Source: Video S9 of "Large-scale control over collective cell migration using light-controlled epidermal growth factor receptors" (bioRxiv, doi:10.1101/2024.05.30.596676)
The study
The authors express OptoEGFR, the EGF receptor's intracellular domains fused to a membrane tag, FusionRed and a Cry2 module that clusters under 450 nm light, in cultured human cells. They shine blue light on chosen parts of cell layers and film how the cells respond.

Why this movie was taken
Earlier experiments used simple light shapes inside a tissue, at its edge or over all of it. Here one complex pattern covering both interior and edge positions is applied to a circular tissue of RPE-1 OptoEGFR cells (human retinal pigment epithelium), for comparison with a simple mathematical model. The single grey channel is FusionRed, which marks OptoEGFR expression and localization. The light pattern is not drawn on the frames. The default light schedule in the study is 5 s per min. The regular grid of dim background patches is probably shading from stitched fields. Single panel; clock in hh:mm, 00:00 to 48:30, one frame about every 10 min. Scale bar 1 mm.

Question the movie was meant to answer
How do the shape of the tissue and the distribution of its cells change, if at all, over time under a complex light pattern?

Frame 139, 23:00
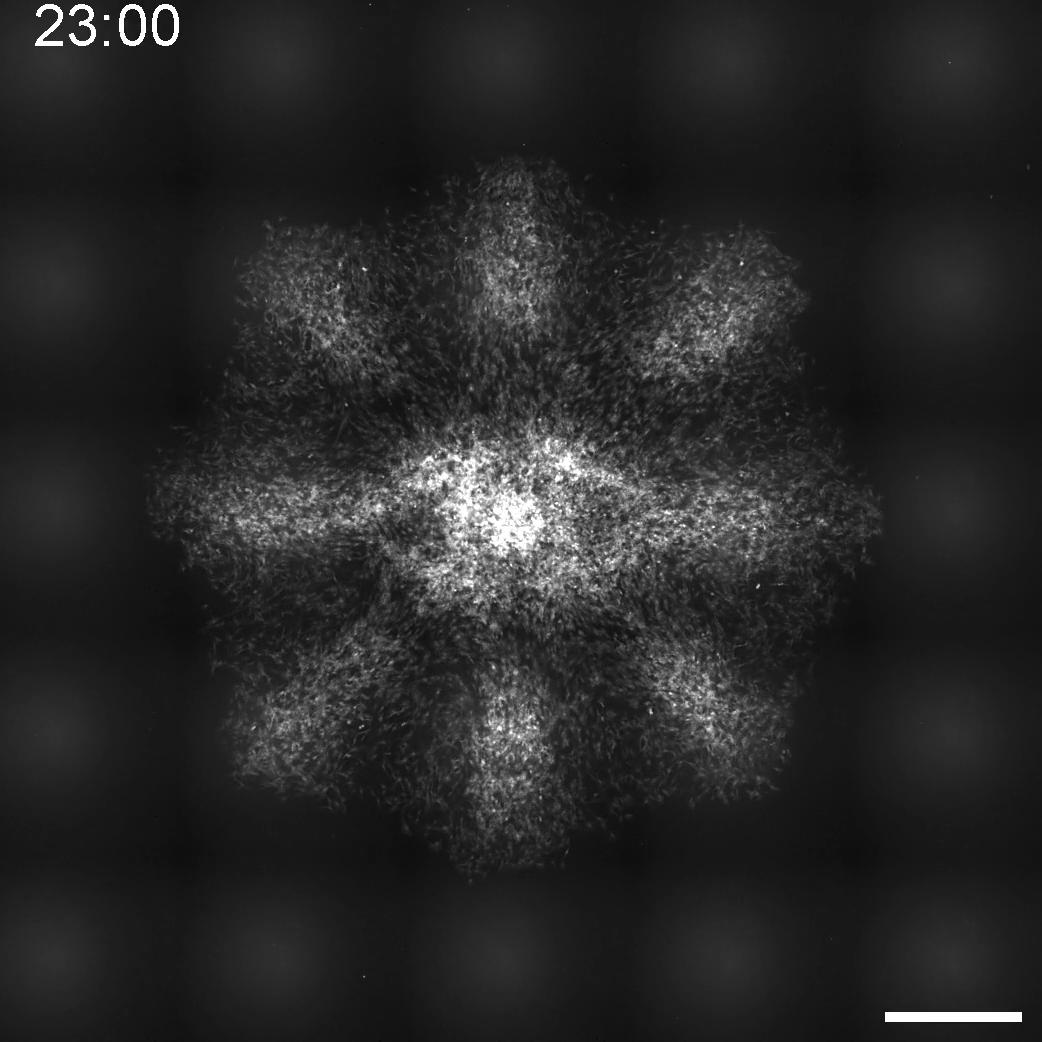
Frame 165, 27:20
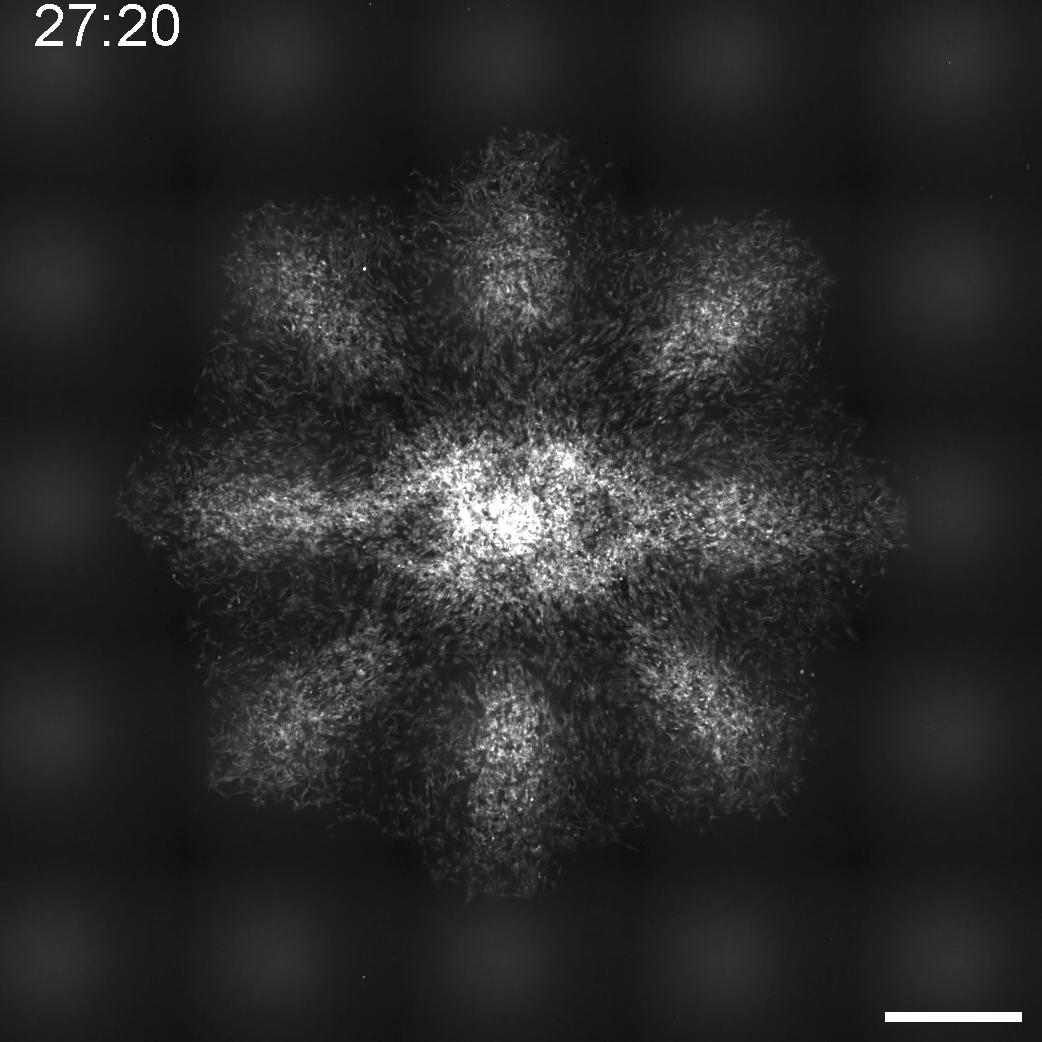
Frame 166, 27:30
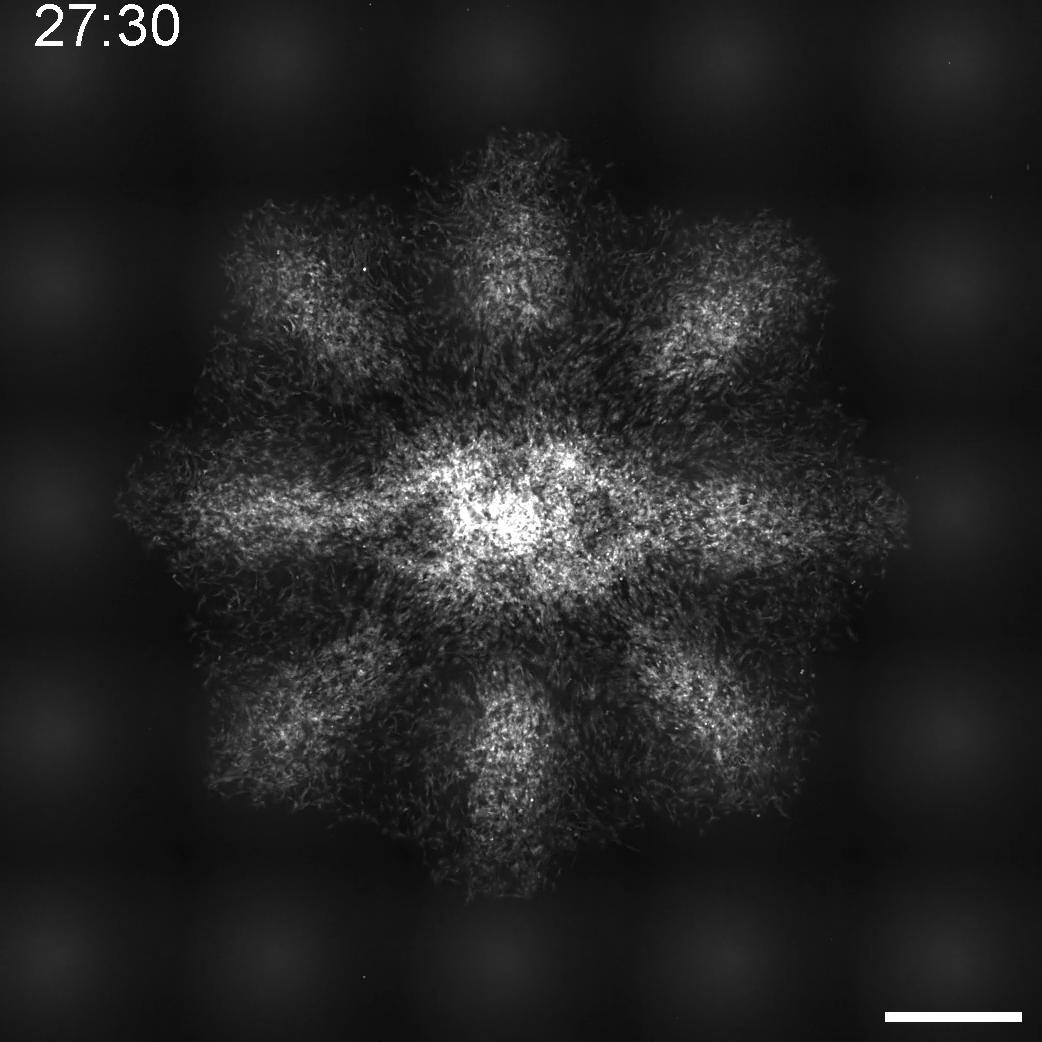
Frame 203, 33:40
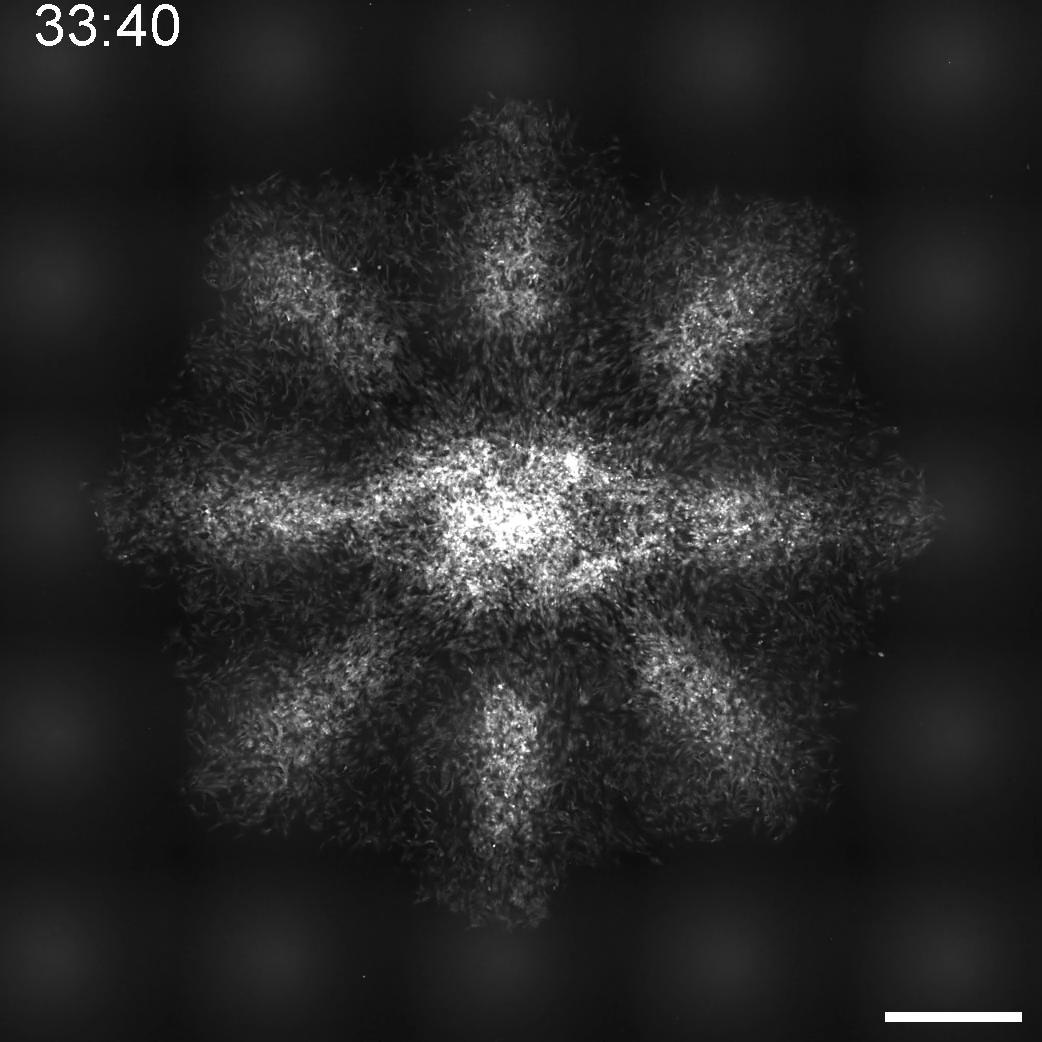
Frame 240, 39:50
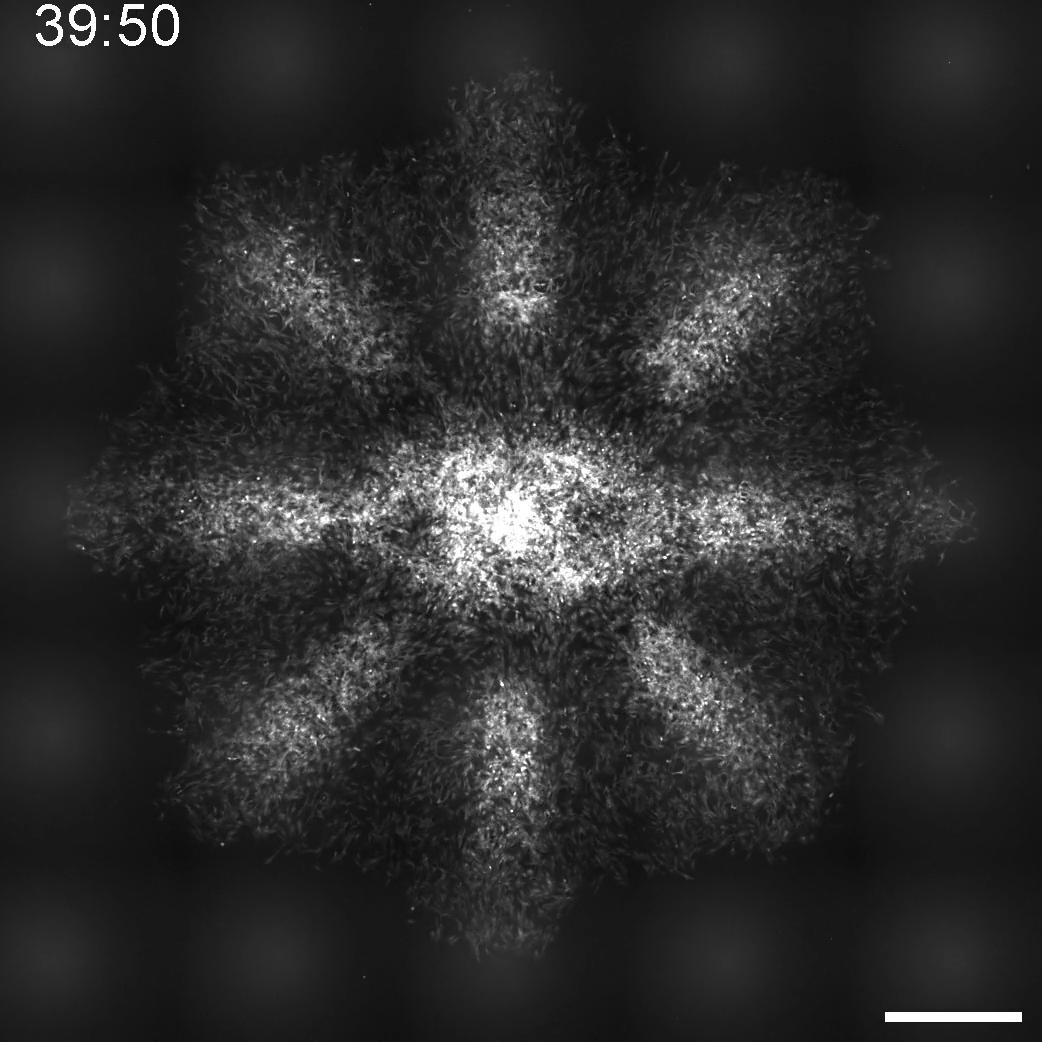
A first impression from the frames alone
Spoke tips keep running out as narrow fingers past the point where the dense spoke stops. Seen: the dense part of each spoke stops at a nearly constant distance from the centre, while thin, sparse tips carry on straight outward, most clearly above and below from about 27:20. They stay about as narrow as the spoke instead of fanning out, and the notes measured them advancing faster than the margin between lobes for much of this time. Inference: if the lit strip ends where density drops, cells keep a directed, collimated course for many hours after leaving the light. That suggests a memory carried by alignment, leader cells, deposited matrix or push from behind, which a purely local light rule would not give. A lit strip that extends further, with thinning at the fast front, remains a plain alternative.

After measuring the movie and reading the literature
Sparse spoke tips are probably still in light
The thin tips that run ahead of the dense spokes are real, but the paper's own picture of the light shows every strip continuing past the place where the dense part seems to stop, so the tips are most likely the thin front of tissue still growing along the light and not cells remembering light they have left.

The decisive test, the light mask out to the tips or a strip of known short length, cannot be run from these files. What follows ranks explanations; it does not prove that the outermost cardinal tips are lit.

A round sheet of OptoEGFR cells under eight radial light strips forms dense spokes with sparse tips running ahead. The first reader asked whether the tips have left the light but keep a directed course.

The tips are real: all 8 spokes end at 3.40-3.68 mm, ahead of all 8 gaps at 3.04-3.20 mm, at three thresholds. The stated fixed end of the dense part is weaker. On the 4 cardinal spokes it falls almost on stitched-field borders, where fitted brightness drops to about 0.63. After correction the fixed-threshold dense contour moves outward in 8 of 8. A slow dense zone and a cardinal shoulder survive correction, so "dense part slow, tip fast" stands.

The inference is not supported. In Figure 5B, 8 of 8 strips run off the panel. The cardinals are lit to at least 2.5-2.7 mm, past the apparent dense end, and the diagonals to about 3.6-3.7 mm, roughly their final fronts. The 4 diagonals thus show tips of similar reach and width under drawn light. Video S2, one lit panel with a drawn box, shows a sparse front at about 35 um/h inside the light while the dense edge stays put. The authors' simulation thins along strips to about 3.4-3.5 mm. Video S5, one tissue per condition, has the lit-over-dark speed advantage the paper reports.

Several measurements do not favour this reading. Three of 4 cardinals slow on passing 2.6 mm, though 4 of 4 lit diagonals slow too. At 36-48 h the diagonals average only gap speed, while 4 of 4 cardinals exceed the gap mean, so late speed tracks neither light nor darkness cleanly. The cardinal shoulder lies at 2.3-2.6 mm by 47 h, close to the panel edge. In my re-simulation, strips cut at 2.42 mm give tips as wide as those observed, while uncut strips stay too narrow; the lit diagonals' equal widening is why I do not read this as darkness.

Outgrowth along lit edges, the pattern and thinning tips are in the source paper. New here are only measurements and the shading correction. The nearest outside paper I opened, PMC7498264, reports MDCK edges at about 30 um/h without light. What makes the tips thin was not tested. Continued light is about 85% likely; memory in the dark about 6%.

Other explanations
1. Field shading alone (about 5%): explains sharp dense ends at field borders in the 4 cardinals; against, gradient and slow half-density contour survive correction and diagonals do not cross borders there.
2. Directional memory, leader cells or matrix track in the dark (about 6%): for, all 4 cardinals stay faster than the gap mean at 36-48 h, radial alignment, surviving shoulder; against, strips lit past the dense end, and 4 of 4 diagonals, shown lit, give the same tips without it. Needs a mask ending just outside the panel.
3. Push from the dense spoke into dark (about 4%): for, the paper attributes outgrowth to density from influx, and in my re-simulation strips cut at 2.42 mm still give some excess (on-axis/flank 1.7-1.8) with FWHM 0.64-0.78 mm, which the observed 0.72 mm would fit better than the constant 0.36 mm of uncut strips (k=1). Against: lit diagonals widen equally, so the model's width is simply too narrow for real tissue.

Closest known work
Nearest: source preprint 10.1101/2024.05.30.596676 (opened): same movie, pattern, lit-edge outgrowth and thinning model strips; left as new are only the tip measurements and the shading correction. PMC7498264 (opened in passages): freely expanding MDCK sheets at about 30 um/h with early fingers; no light, other cell line. PMC4831833 (not opened): edge speed depends on confining shape in MCF7/MDCK. PMC6110746 (not opened): followers determine leader emergence. PMC9282860 (not opened): single-cell EGFR working memory, the type of memory proposed, not tested here. Searches at checks.

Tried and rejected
Withdrawn from my first draft: 'cardinal fronts do not slow after 2.6 mm'. A direct test with contiguous fronts at three thresholds shows 3 of 4 do slow; 4 of 4 diagonals also do. Also narrowed: tip speed advantage late holds for the 4 cardinals, not for diagonals as a group. Rejected: strictly fixed dense end (8 of 8 contours move); widening as a sign of darkness (lit diagonals widen too). First S2 measurement failed on overlay text and lines and was redone; its dark-panel front (19 um/h) jumps and is rough. Upper-spoke front in a check before about 24 h was pinned by a speck; a check replaces it. S5: equivalent radius 97 to 163 px dark, 99 to 181 px lit over about 22 h, about 30 and 37 um/h from its scale bar, one tissue each. Caveats: shading fit assumes gap texture depends on radius and field position; intensity is a proxy for density; mask distances read by eye; model re-simulated from the Methods with k taken as a velocity-like term.

